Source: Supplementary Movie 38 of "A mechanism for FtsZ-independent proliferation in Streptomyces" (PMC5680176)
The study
The authors delete the cell-division gene ftsZ in Streptomyces venezuelae, a bacterium that forms branching filaments (hyphae), and use time-lapse microscopy to ask what happens to hyphae after mechanical or enzymatic damage.

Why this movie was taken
It belongs to a set following the protein DivIVA, fused to mCherry, in hyphal fragments of the ΔftsZ mutant and in wild-type spores. This one is most likely a ΔftsZ fragment, made by repeated pipetting; the movie's own description was not available, so the genotype is not certain. Cells were in a CellASIC ONIX microfluidic chamber with TSB medium at about 32 °C. Red is DivIVA-mCherry (500 ms exposure). Blue appears to be the transmitted-light image in false colour, with cells dark; this is inferred from the frames. Single panel, 9 frames, no printed clock; the paper gives 5–15 min between images in general. The red bar is an unlabelled scale bar, probably 5 µm. The large round dark object is not identified in the paper.

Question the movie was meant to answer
Does the fragment change over time, and where is the DivIVA-mCherry signal as it does or does not?

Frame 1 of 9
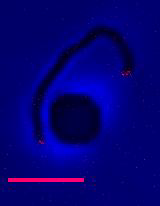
The subject is a short Streptomyces venezuelae filament, probably a piece sheared from a ΔftsZ hypha. Streptomyces hyphae normally elongate at their tips, where DivIVA gathers on the curved membrane and organises wall synthesis; new DivIVA clusters along the side wall mark future branches. FtsZ builds the cross-walls that divide a hypha into compartments. If this is the mutant, the hypha had no FtsZ-dependent cross-walls, so a break could drain the cytoplasm unless the wound is sealed by other means; in S. coelicolor, cross-membranes that form without FtsZ have been proposed to do this (PMC4909990). The experiment asks whether such a fragment survives and regrows, and whether DivIVA sits where it does.

Here the filament is one unbranched, curved cell about 13 µm long, if the bar is 5 µm. Its width is nearly even, with no swollen spore body, which fits a fragment better than a germling. It is dark along its whole length, suggesting that it has kept its cytoplasm, although one image cannot show that it is alive. DivIVA-mCherry is concentrated at both ends, more at the end farther from the round object, with no clear cluster between. A fragment with one original tip and one broken end might be expected to carry DivIVA at only one pole. Two foci could therefore mean that a broken end has already become a pole, or that both ends are original tips; the frame cannot distinguish these. The round body, about 3 µm wide, is a pillar of the growth chamber: identical bodies form a regular grid in other movies of this set.

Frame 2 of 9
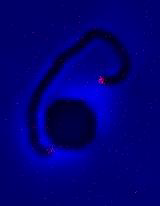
The fragment is alive and growing from both ends. It has lengthened from about 13 µm to roughly 15.5 µm, assuming the bar is 5 µm. The end farther from the pillar has gained about 1.5 µm and curled inward, while the other has gained about 1 µm and turned along the pillar's edge. The older middle keeps its shape and place beside the pillar, so the new wall was added at the poles, as expected for Streptomyces tip growth, with no sign of stretching along the side.

DivIVA-mCherry now caps both advanced ends and appears nowhere else clearly. It is brighter and more compact at the faster one, and still weak at the other. It has therefore stayed with the growing tips, where it probably keeps recruiting the wall-building machinery. Growth also implies that the cell holds turgor, so any broken end must already be sealed. Whether one of these tips arose at a break remains open, because both poles carried DivIVA from the start.

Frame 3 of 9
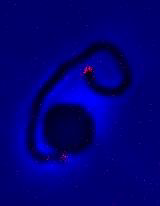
Both poles keep extending, and the faster one is now turning back toward its own older wall. The end farther from the pillar gained about 1.5 µm, bending so that the tip points at the hypha's flank, while the other gained nearly 1 µm and now presses against the pillar's edge. The stretch between them kept its length and shape but swung a few degrees toward the pillar, so that the arch moved by about 0.7 µm and the part beside the pillar by about half as much. This is passive pivoting of older wall, not growth. Probably the slower tip, pushing against a fixed pillar as it rounded it, levered the rest of the cell.

DivIVA-mCherry travelled with both advancing tips and is brighter and cap-like at the faster one, consistent with a larger polar assembly, although focus could contribute. The steady inward curve suggests slightly uneven wall insertion around the tip, or confinement in the shallow chamber. A speck only a few pixels wide lies about 1 µm behind the slower tip; it could be DivIVA left on the side wall, as happens when Streptomyces branch sites form by splitting from the tip cluster (PMC3297577), but it is too small to trust from one frame. No branch is visible.

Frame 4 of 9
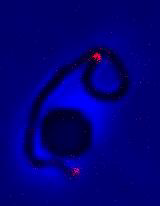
The faster tip has grown into its own older wall, closing the hypha into a loop. It gained roughly 1.1–1.3 µm and its DivIVA-mCherry cap now lies against the inner flank of the arch. The cap stays bright and compact on contact, so the polar assembly has not dispersed. One frame cannot show whether the tip will stall, slide along the wall or cross over it. Touching or overlapping walls would not imply fusion.

The slower pole gained about 1 µm, nearly matching the other, and has left the pillar's edge, veering away from it. The pillar probably deflected it, since the tip was pressed against that edge just before. The cell as a whole has stopped swinging and its older wall holds its place. DivIVA is now clearer at this pole, perhaps from further accumulation or better focus, while the wall just behind looks faint, so this end may be tilted out of the focal plane.

The speck noted earlier behind the slower tip has not persisted, so it was probably noise. No branch or lateral DivIVA focus is evident, and growth remains confined to the two poles.

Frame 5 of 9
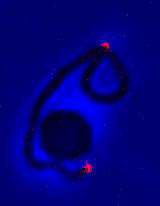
The faster tip did not stall where it met its older wall. It kept elongating and has probably passed over or under the arch, because its DivIVA-mCherry cap has moved about 1 µm from the inner flank to the outer edge. The cap stayed compact, so contact has not dismantled the growth machinery. The arch and loop held their place to within about 0.1–0.2 µm as the tip went by, so it seems to have slid past without pushing the older hypha noticeably aside. The tip gained about 1.1 µm, as much as in the previous interval, so the obstacle cost it no measurable speed, and nothing suggests that the walls fused.

The other pole gained roughly 1 µm and now curves back toward the pillar instead of continuing to veer away. DivIVA is about twice as bright there, and the wall just behind is also sharper, so better focus probably explains part of the increase, though more DivIVA may also have gathered. Both poles are now comparably active, with no lateral focus or branch.

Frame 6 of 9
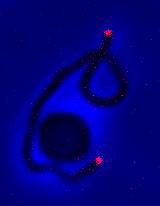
The faster tip has crossed its older wall and now grows freely beyond it, confirming the crossing suggested in the last note. About 1 µm of new hypha projects outside the arch, capped by DivIVA-mCherry and in line with the inner limb of the loop. That continuity makes a new branch at the crossing unlikely. The loop kept its shape and size while the tip advanced roughly 0.9 µm, so the older wall is not lengthening noticeably and the new material was added at the pole. The cap's unbroken passage suggests that contact neither displaced DivIVA nor reset polarity.

The other pole gained about 1 µm, extending obliquely past the round body without bending tightly around it. Its DivIVA is now a compact cap with sharp wall behind, consistent with the tip having come into focus. The two poles therefore grow at nearly equal rates, and the side wall shows no convincing DivIVA focus or branch.

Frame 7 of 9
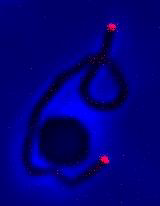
Both poles are still growing, but the cell's elongation per image has dropped to about half. It added roughly 2.1–2.6 µm in each earlier interval and only about 1.1 µm in this one. Measured against the pillar and the old loop, which moved together in the field, the tip beyond the crossing gained about 0.7 µm and the other about 0.5 µm. An abrupt drop at both ends at once, with no new obstacle in front of either, fits a change shared by the whole cell or a shorter interval between images better than a local obstacle.

The loop and arch kept their size, so new wall is still added only at the poles. The tip that once coiled inward has run almost straight since the crossing, which argues against a fixed bending bias in its wall synthesis. The other pole also extends nearly straight, clear of the pillar.

DivIVA-mCherry remains a compact cap on each tip, if anything brighter, so the slower advance does not reflect loss of the polar assembly. A faint, diffuse signal has appeared where the two hyphal segments cross, stronger than on most of the side wall. Two stacked segments would add their weak fluorescence there, so it need not be a branch site, and no branch is visible.

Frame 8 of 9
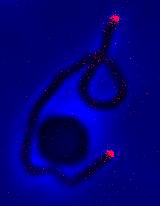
Both poles are still growing, at about the reduced pace seen in the last interval. Each tip gained roughly 0.5 µm relative to the pillar and the loop. Because the lower pace has now held over two intervals and the ends match closely, a measurement slip is less likely. A shared cause remains the better reading, such as a cell-wide limit on wall precursors or shorter gaps between images, but the frames cannot separate these.

The loop and the kink beside the pillar kept their shape, so older wall stays put while the poles add new wall. The tip beyond the crossing now veers slightly, perhaps because wall insertion shifted around its apex.

DivIVA-mCherry remains one compact cap per tip. The diffuse signal at the crossing has recurred in the same place, slightly stronger, and a weak signal also shows along parts of the loop. Neither has gathered into a focus, so stacked hyphae and a diffuse DivIVA pool explain them better than a nascent branch. By my running estimate the cell has about doubled in length without a branch or a visible lateral DivIVA cluster to start one.

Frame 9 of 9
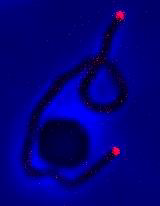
Both poles keep extending at the same reduced rate: each tip gained about 0.5 µm relative to the pillar and loop, which shifted together. The lower pace has now held for three intervals with the ends matched, so the cell has settled into steady growth rather than stalling. Whether precursor supply or frame spacing set that pace remains unknown. The tip beyond the crossing continues its slight veer, in the same rotational sense as the earlier coil but much more gently, while older wall keeps its shape.

DivIVA-mCherry remains a compact cap on each tip. A weak diffuse signal now follows most of the old hypha, and it has grown stronger over the last frames, which suggests a rising pool of DivIVA-mCherry away from the tips, although autofluorescence is possible. It is strongest at the crossing, where it has recurred in place over three frames. Two stacked hyphal segments would add their fluorescence there, which fits better than a nascent branch site, since no focus or outgrowth has formed.

Overall, the fragment survived and regrew only where DivIVA sat. Because both poles carried DivIVA from the start, the movie cannot show how, or whether, a broken end became a tip.

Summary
A Streptomyces hypha lengthens at its tips, where DivIVA is known to organise wall synthesis. This cell, probably a ΔftsZ fragment, was one unbranched filament of about 13 µm in frame 1, with weak DivIVA-mCherry at both ends. By frame 9 it was roughly 27–28 µm long, if the bar is 5 µm. There is no clock; at the paper's usual 5–15 min per image, the movie spans about 40–120 min.

Both poles grew throughout. In frames 1–3 the pole farther from the chamber pillar grew faster (about 1.5 µm per interval against about 1 µm) and curled inward. It reached its own older wall at frame 4, passed over or under it at frame 5, and was clear by frame 6. The other pole pressed along the pillar's edge at frame 3, when the whole cell swung a few degrees, and then turned away. From frame 3 to 6 both tips gained about 1 µm per interval; from frame 6 on this fell abruptly to about 0.5 µm at each end. DivIVA rode both tips as compact caps that became several times brighter. Older wall pivoted once but did not visibly lengthen, so new wall was probably added only at the poles. Continued growth implies an intact, turgid cell.

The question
Yes, the fragment changes: it grows at both ends, and DivIVA-mCherry marks each growing end in every frame. The movie answers this clearly. Frames 1–3 show growth from both labelled poles, and frames 5–9 show caps advancing with the tips while the side wall, which has no DivIVA focus, forms no branch. Movie 39 of the same set gives a useful contrast: one blunt end of its fragment carries no DivIVA focus and does not advance over seven frames, while labelled sites elsewhere grow out.

On regeneration after damage the answer is only partial. Both poles already carried DivIVA in frame 1, so neither breakage, sealing nor the first arrival of DivIVA was seen, and we cannot tell which end, if either, was broken. The genotype is also uncertain. The link between DivIVA and growth is a correlation here; its causal role comes from other work.

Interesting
First, the DivIVA caps brightened about five- to eightfold (frames 1, 5, 9) without becoming clearly narrower, while elongation per interval halved at both ends at once after frame 6. Cap brightness therefore does not set the rate here. Several tips in Movie 40 also slow together midway, whereas tips in Movie 39 do not, so a shared limit such as medium or precursors, or a change in frame spacing, is more likely than a fault at one tip. Newly formed or recovering poles may still be building their assemblies. Confidence is low to moderate, because focus, display clipping and frame spacing could contribute. Timestamped z-stacks with calibrated intensity, alongside labelling of new wall, would test it.

Second, a tip crossed its own wall without losing its cap or slowing, and without visibly moving the older hypha (frames 4–6). Its tight inward curl then gave way to nearly straight growth with a gentle bend. The polar machinery may tolerate contact, with the early curl reflecting confinement or a temporary asymmetry. I am confident of the crossing, much less of the cause. Three-dimensional imaging in chambers of different heights would help.

Third, the cell roughly doubled in length without branching or forming a clear lateral DivIVA cluster, even as a weak diffuse signal rose along the old hypha in frames 7–9. In S. coelicolor, new foci mostly split off from tip foci and must grow before they branch (PMC3297577), so two active poles may capture most available DivIVA, or the movie may simply be too short. Confidence is low; longer movies, or laser ablation of one tip, could test it.

